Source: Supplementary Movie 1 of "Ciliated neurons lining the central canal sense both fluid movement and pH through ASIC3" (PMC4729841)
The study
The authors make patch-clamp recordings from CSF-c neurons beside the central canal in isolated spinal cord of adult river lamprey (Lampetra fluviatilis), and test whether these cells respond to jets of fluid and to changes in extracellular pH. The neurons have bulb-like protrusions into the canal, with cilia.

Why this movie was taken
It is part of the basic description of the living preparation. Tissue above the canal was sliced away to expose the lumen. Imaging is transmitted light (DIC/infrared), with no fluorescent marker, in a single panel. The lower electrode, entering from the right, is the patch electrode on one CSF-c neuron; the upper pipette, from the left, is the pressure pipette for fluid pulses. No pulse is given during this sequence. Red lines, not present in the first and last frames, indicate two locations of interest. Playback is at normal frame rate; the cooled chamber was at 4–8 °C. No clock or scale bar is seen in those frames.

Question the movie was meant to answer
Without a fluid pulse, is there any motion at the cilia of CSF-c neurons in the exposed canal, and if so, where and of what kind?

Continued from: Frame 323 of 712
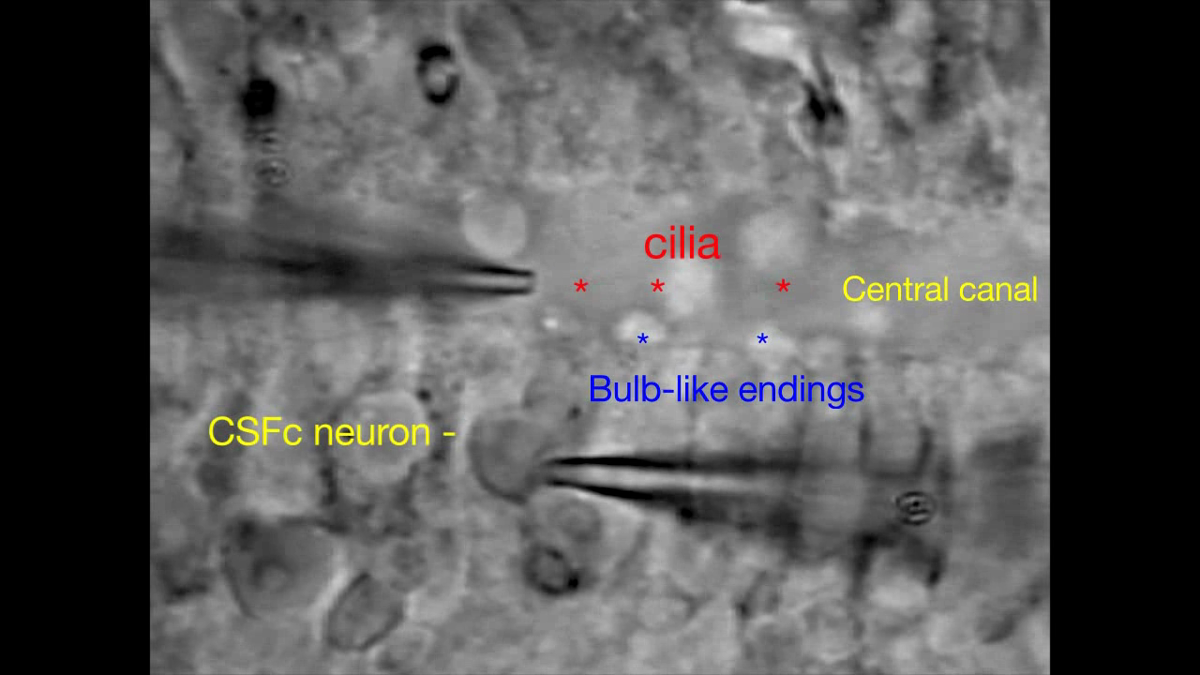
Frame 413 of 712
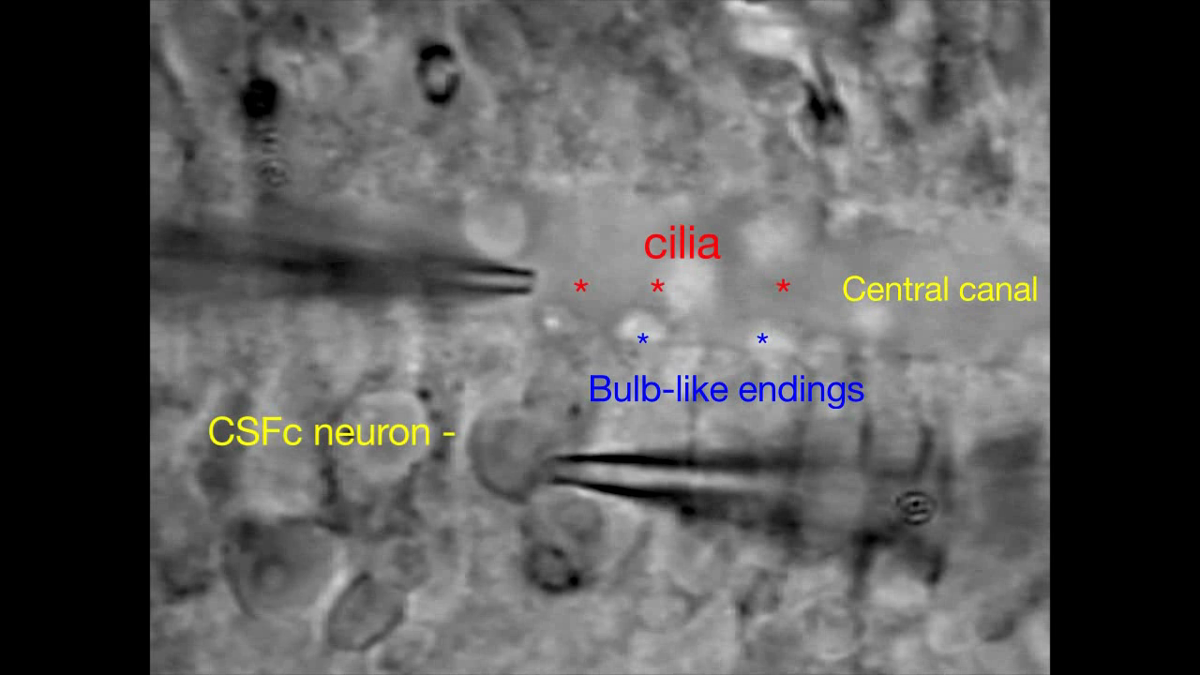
Beating continues beside the marked endings, and the neurons themselves stay quiet. The dark fleck at the second bulb recurs several more times, again moving outward, and the gap beside the clearer bulb and the fluid below the pressure pipette's mouth remain active. The bulbs keep their domed faces and places, and the small bright body below the pipette's mouth stays put, so nothing suggests that canal fluid has begun to push on them. The drifting dark particle doubles back within a small area and fades from focus, which fits local stirring better than a stream along the canal.

The patch electrode creeps toward the canal by about 2% of a soma's width relative to the soma, a slow movement of the electrode and not of the cell, whose far edge and rounded outline are unchanged. The lasting outlines of soma and bulbs argue against gross swelling, though they say nothing about electrical activity or channel opening.

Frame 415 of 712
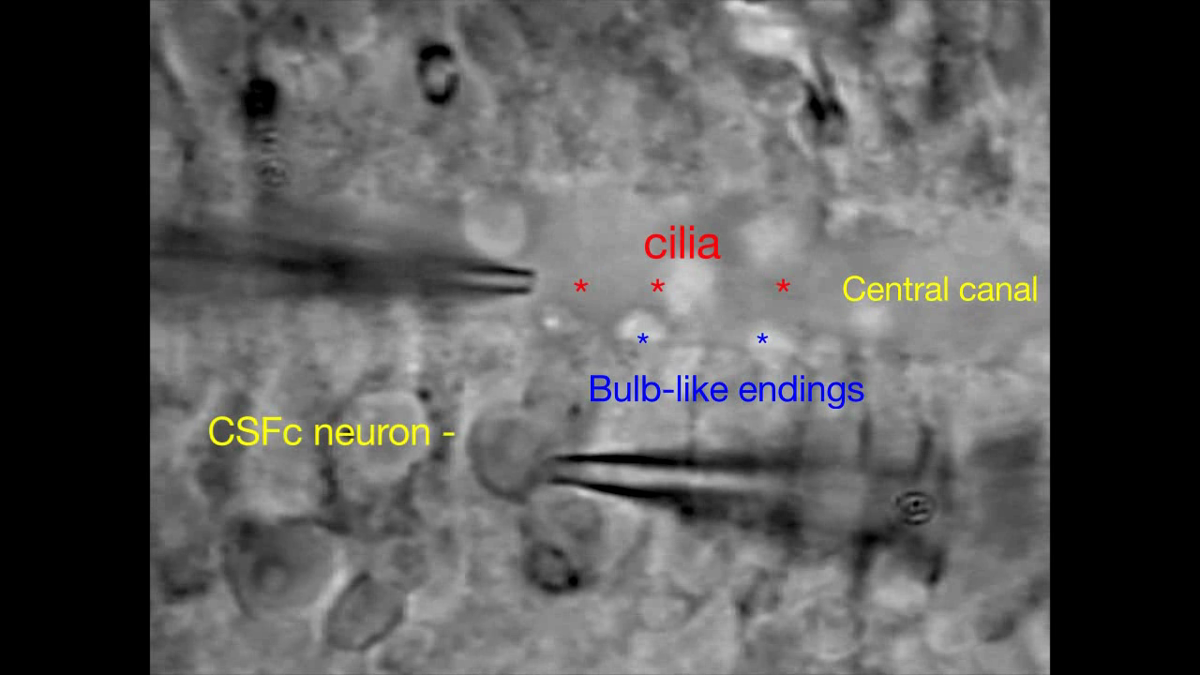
The cilium-like structure beside the second marked bulb is caught moving over these two frames. Its dark fleck shifts slightly farther from the bulb and toward the wall, by a few hundredths of a soma's width, while the bulb keeps its low dome and the pale bodies near it hold their spacing. The fluid beside both marked bulbs changes about twice as much as tissue away from the canal. The patched soma keeps its outline against the electrode.

Two frames at normal playback probably span less than a tenth of a second. At 4–8 °C dynein motors would be expected to cycle more slowly than in warm tissue, so only part of a stroke falls within this step, as seen here. The fixed bulb again shows that the shaft, and not its base, is what moves.

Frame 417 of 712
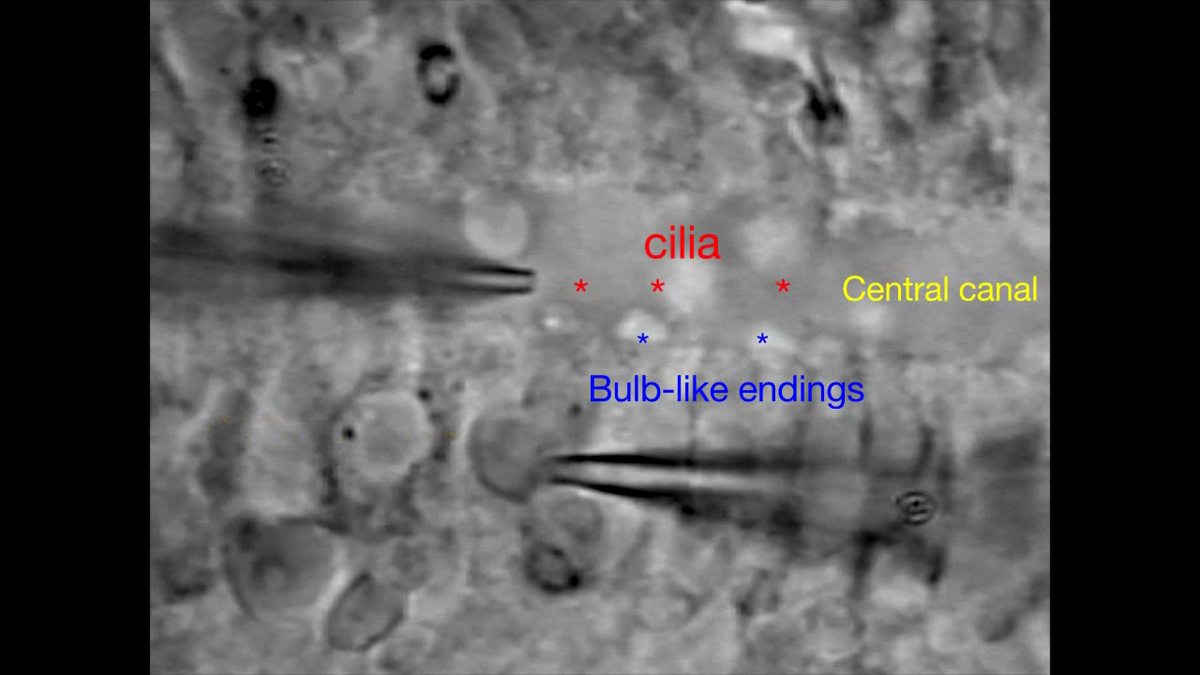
The fleck beside the second marked bulb moves outward by another small step over these two frames, continuing the same stroke, and the canal wall does not move with it. The fluid beside the other two cilia marks also changes more than the tissue. The removal of the authors' cell label exposes the soma beside the patched neuron more fully. This neighbour is round and pale, with an unbroken rim and a small dark granule at the edge facing away from the patched cell. The granule was partly hidden by the lettering, so it did not newly form or move in.

The neighbour lies about as far from the lumen as the patched soma, so it may be another CSF-contacting neuron, but no process to the canal can be followed and it could be a different cell type. The granule might be a pigment or lysosomal body, or debris on the surface; transmitted light cannot tell these apart.

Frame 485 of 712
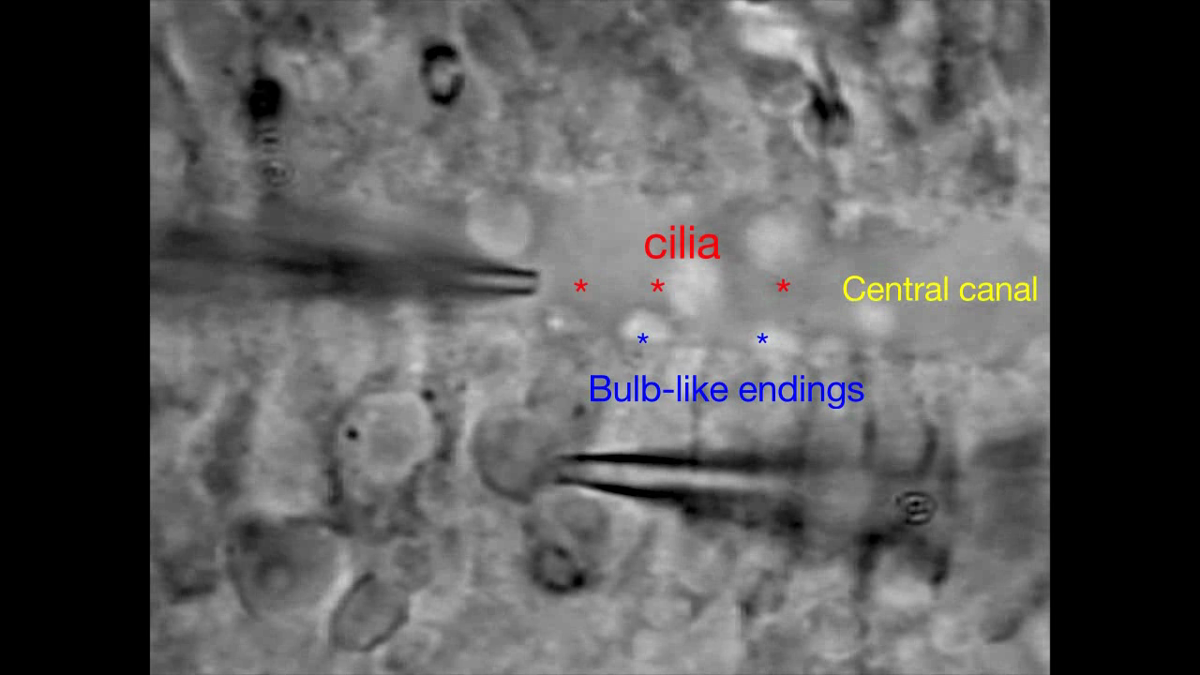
Cilia-like motion carries on beside the marked bulbs, and the cells around it stay still. The dark fleck at the second bulb recurs about five times in this stretch, which probably lasts two to three seconds at normal playback, so it returns about twice a second. That is slow for motile cilia: in larval zebrafish, cilia in the central canal beat near 12 times per second [PMC10617989]. The cold may account for part of the difference, although a different kind of cilium could too.

The somata, endings and both pipettes shift together along the canal by about a twentieth of a soma's width. This is drift, with no bending of an ending or pulling on the patched cell.

The dark granule in the neighbouring soma keeps its place against the rim. A particle loose in the cytoplasm would probably jitter or be carried by motors, so the granule is more likely held by the cytoskeleton, packed against the membrane or stuck outside it.

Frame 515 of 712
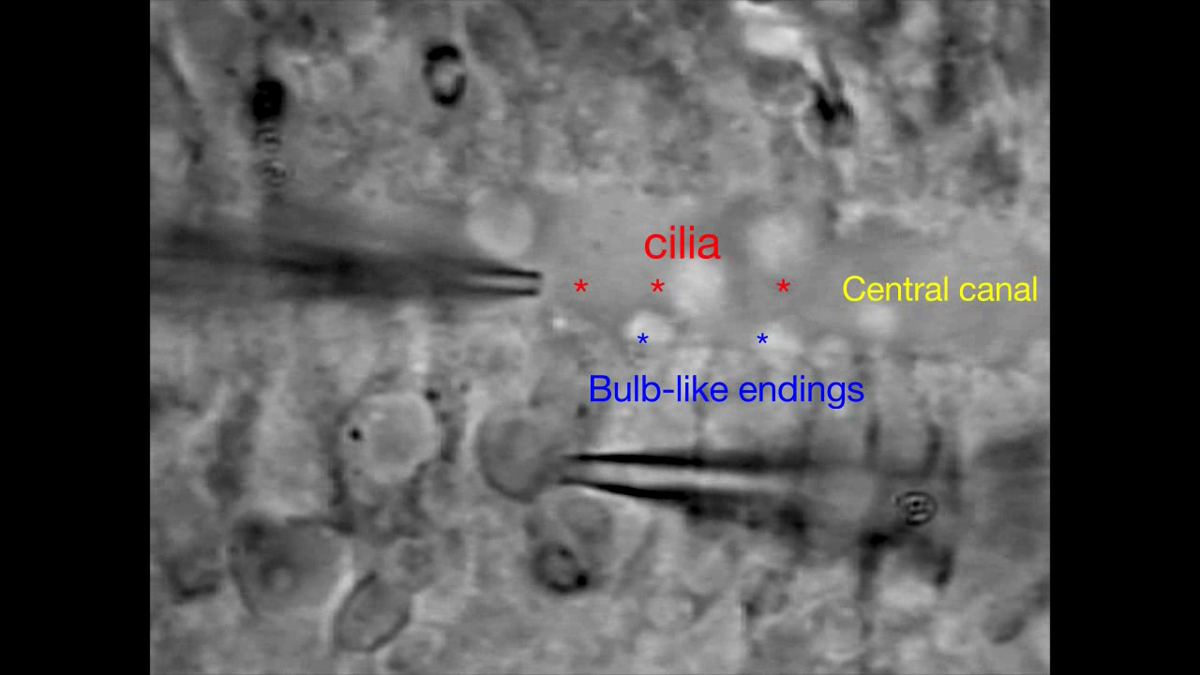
The stroke beside the second marked bulb repeats, with one clear sweep over the bulb's edge and down toward the wall late in this stretch, and the gap beside the clearer bulb stays active. Somata, endings and both pipettes creep together along the canal by a few hundredths of a soma's width, continuing the same drift, so no ending is bending.

The neighbour beside the patched neuron appears to contain a large round disc, probably its nucleus, with the dark granule in the narrow space between the disc and the cell's rim. If so, the granule is cytoplasmic or on the surface, and its fixed place fits tight packing there. In other slice preparations, a pale soma with a conspicuous nucleus often marks an injured, swollen cell, so this neighbour may have been stressed by the cutting. It does not enlarge here, and the patched soma lacks this look. Even so, the preparation is healthy enough for cilia to go on moving.

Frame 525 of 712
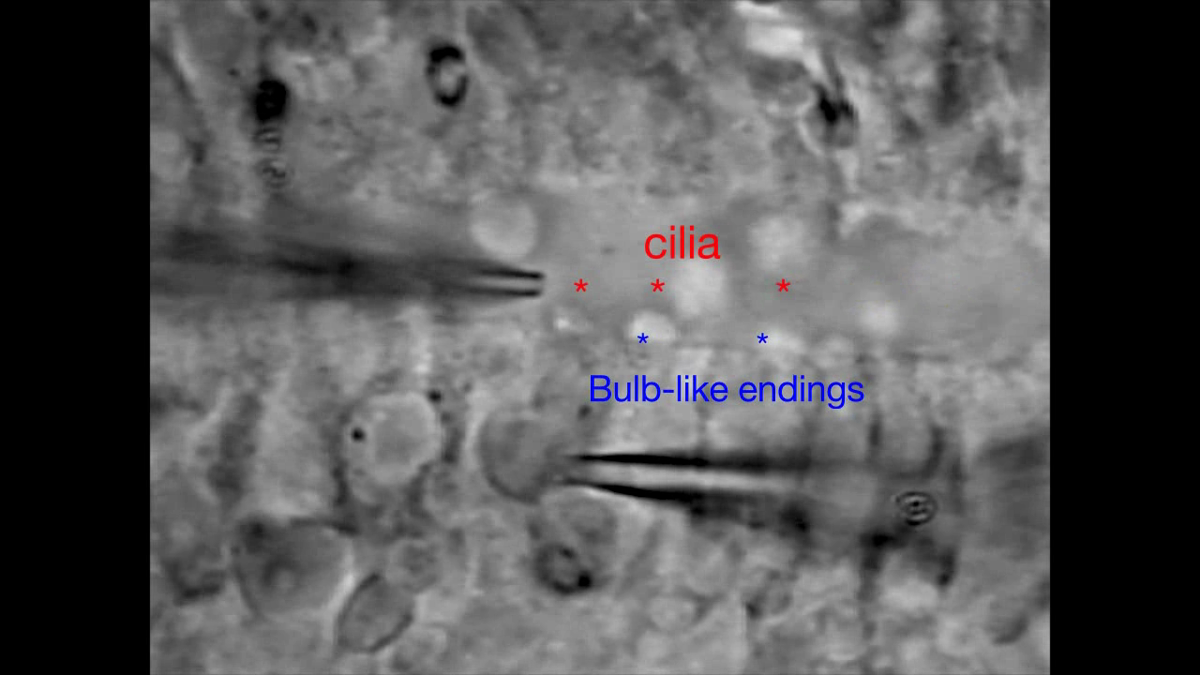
The canal fluid now carries a visible particle: a small dark speck lies in the lumen beyond the pressure pipette, well away from the wall. It is away from the marked bulbs, so it is probably loose debris and not a cilium. The neurons and wall stay quiet, sharing the same creep along the canal, while the dark fleck at the second marked bulb makes another short step outward.

Removal of the canal label uncovers a stretch of lumen beyond the second marked bulb. The pale round body near the wall there keeps its place, so it is probably attached, although its stalk is not visible, and no ciliary tuft can be made out.

Lampreys, like zebrafish, have a Reissner fibre, an extracellular thread running along the canal, and in zebrafish it works with CSF-contacting neurons to detect curvature [PMC10617989]. No continuous thread is resolved here. It may have been lost when the canal was opened, or lie out of focus. If it is gone, any response to a jet would more likely begin with fluid acting directly on the endings or their cilia.

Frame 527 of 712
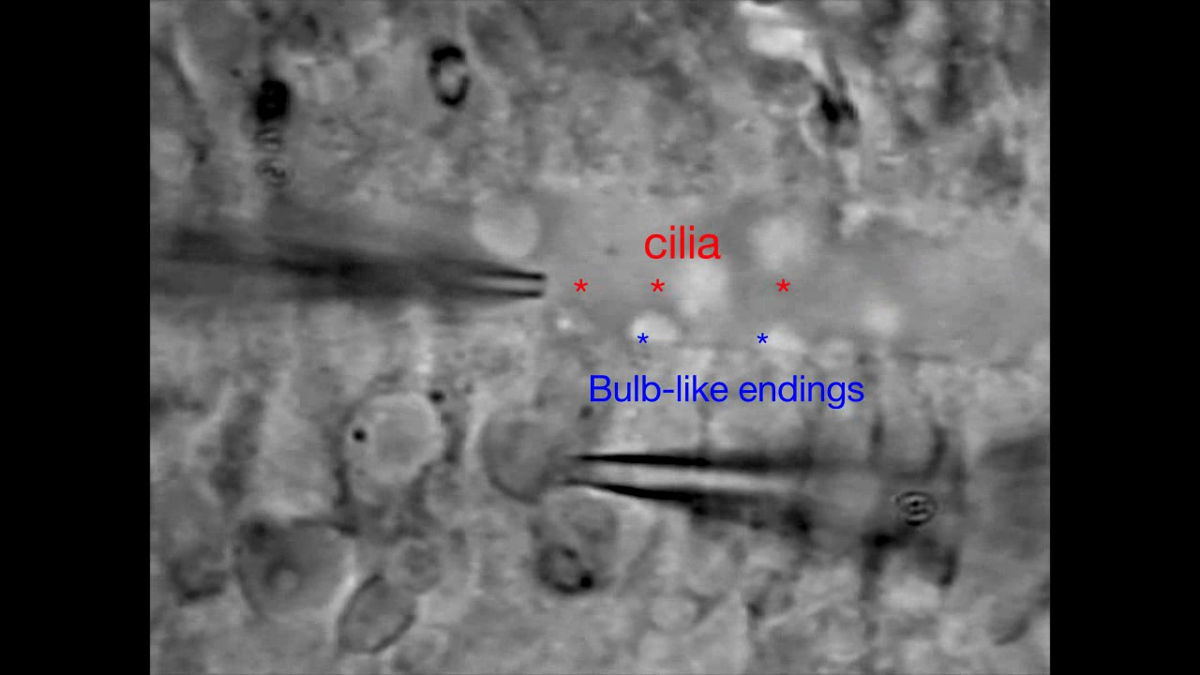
The fluid beside the clearer marked bulb and below the pressure pipette's mouth changes a little more than the wall over these two frames, but no fleck can be followed at the second bulb. Two frames cover only a fraction of the slow stroke seen there before, so its absence probably means the shaft is out of focus, not that it has stopped.

The patched soma, the pale neighbour with its granule, the bulb-like endings and the pressure pipette's mouth all step the same way along the canal by about one hundredth of a soma's width. A step shared by deep somata and canal surface is drift or a slight jolt of the preparation or view. The dark particle beyond the pipette hardly moves, so no jet leaves its mouth.

The small bright body below the pipette's mouth looks slightly less distinct, but the change is no larger than its earlier flicker. The neighbour's granule keeps its place against the presumed nucleus, so nothing is visibly shifting inside that cell.

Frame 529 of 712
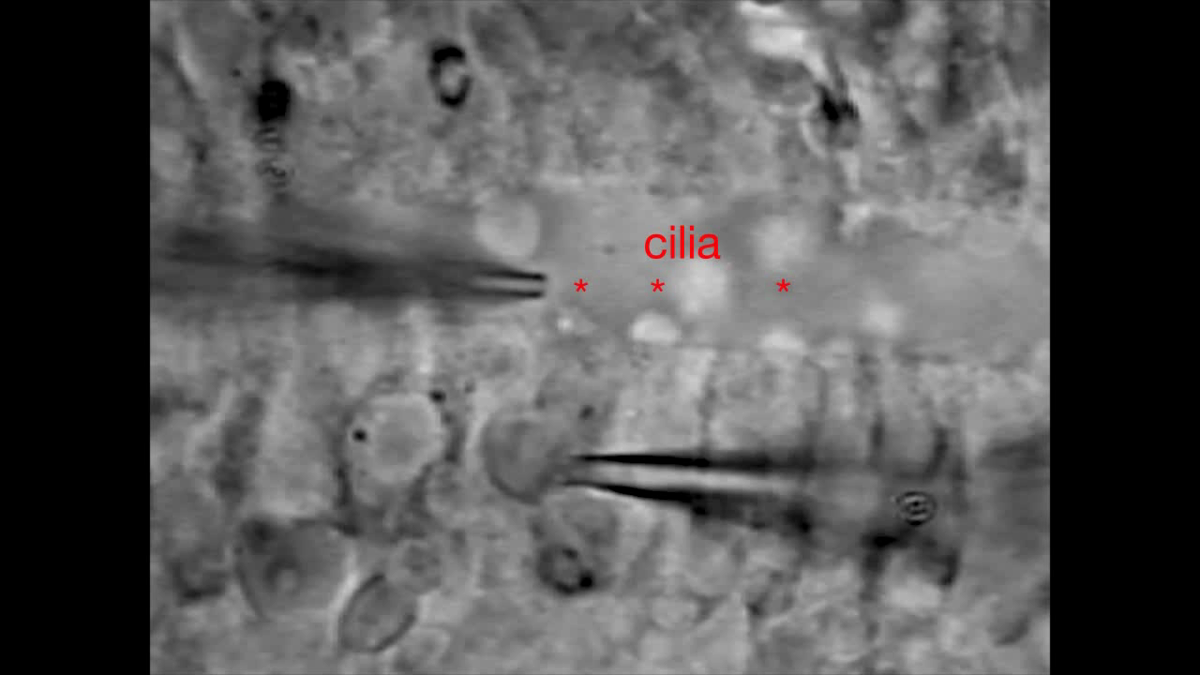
The CSF-contacting neurons and canal wall do not move over these two frames apart from a tiny shared step, and no stroke can be followed at the second bulb; such a short step would miss most of one. Removal of the authors' bulb label uncovers both endings and the wall beneath them. Each ending is a pale dome, the clearer one about half a soma wide, with its flat base along the wall and its rounded face in the fluid, which strengthens the earlier reading of anchored terminals. Their outlines are those seen before the labels appeared, with no sign of swelling.

Beneath them, the wall is divided into pale blocks by thin dark lines running away from the lumen. These are probably ependymal cells and their borders, although some could be CSF-contacting cells. A neuron's process would have to pass between such cells to reach its bulb, but no stalk can be followed from either dome, so neither can be assigned to the patched soma.

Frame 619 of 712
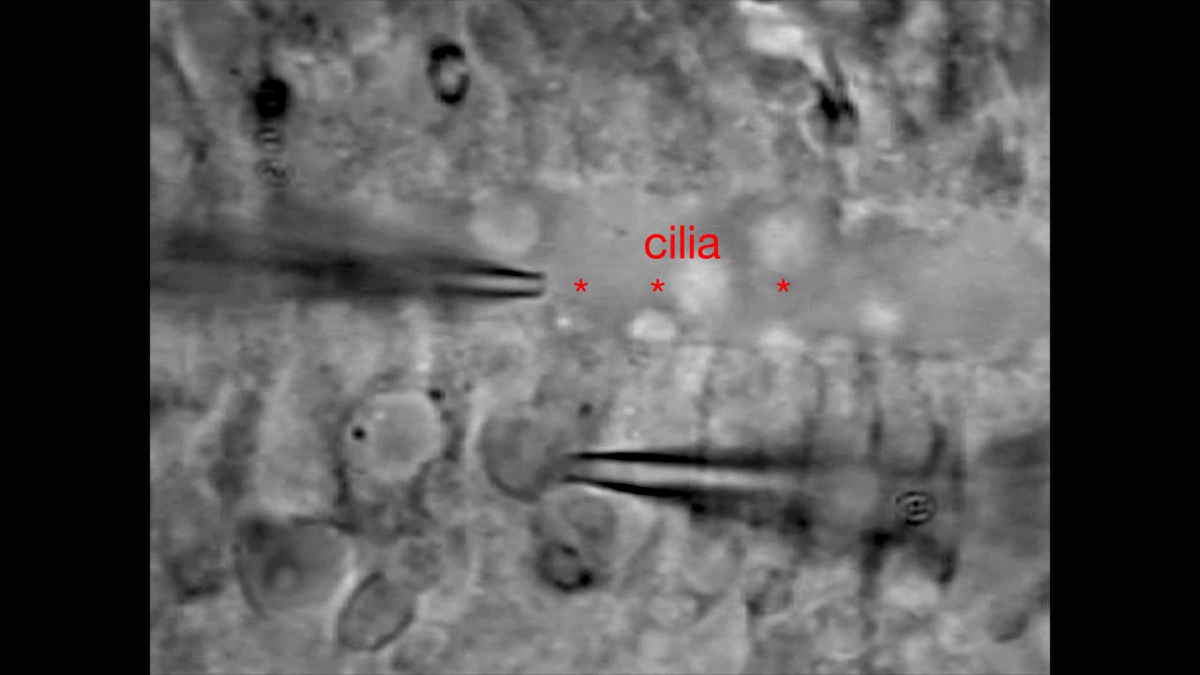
With the bulbs uncovered, the beat beside the second marked ending is at its plainest. Over this interval, probably three to four seconds, the dark fleck passes outward repeatedly, at least five times, from above the dome down past its edge toward the wall. Successive passes often come ten to twelve frames apart, or about two to three each second. The bulb beneath does not rock. The gap beside the clearer bulb and the fluid below the pressure pipette's mouth also keep changing, and a broader patch near a large pale body farther along the lumen shimmers more slowly.

The dark particle beyond the pipette drifts along the canal, turns toward the opposite wall and begins to come back, staying within about a third of a soma's width. So the fluid there circulates gently, perhaps stirred by cilia, perhaps by bath flow or a weak leak, without streaming down the canal.

Both bulbs, the patched soma and the neighbour's granule share a net shift of only about one hundredth of a soma's width, after a brief shared rocking at the start.

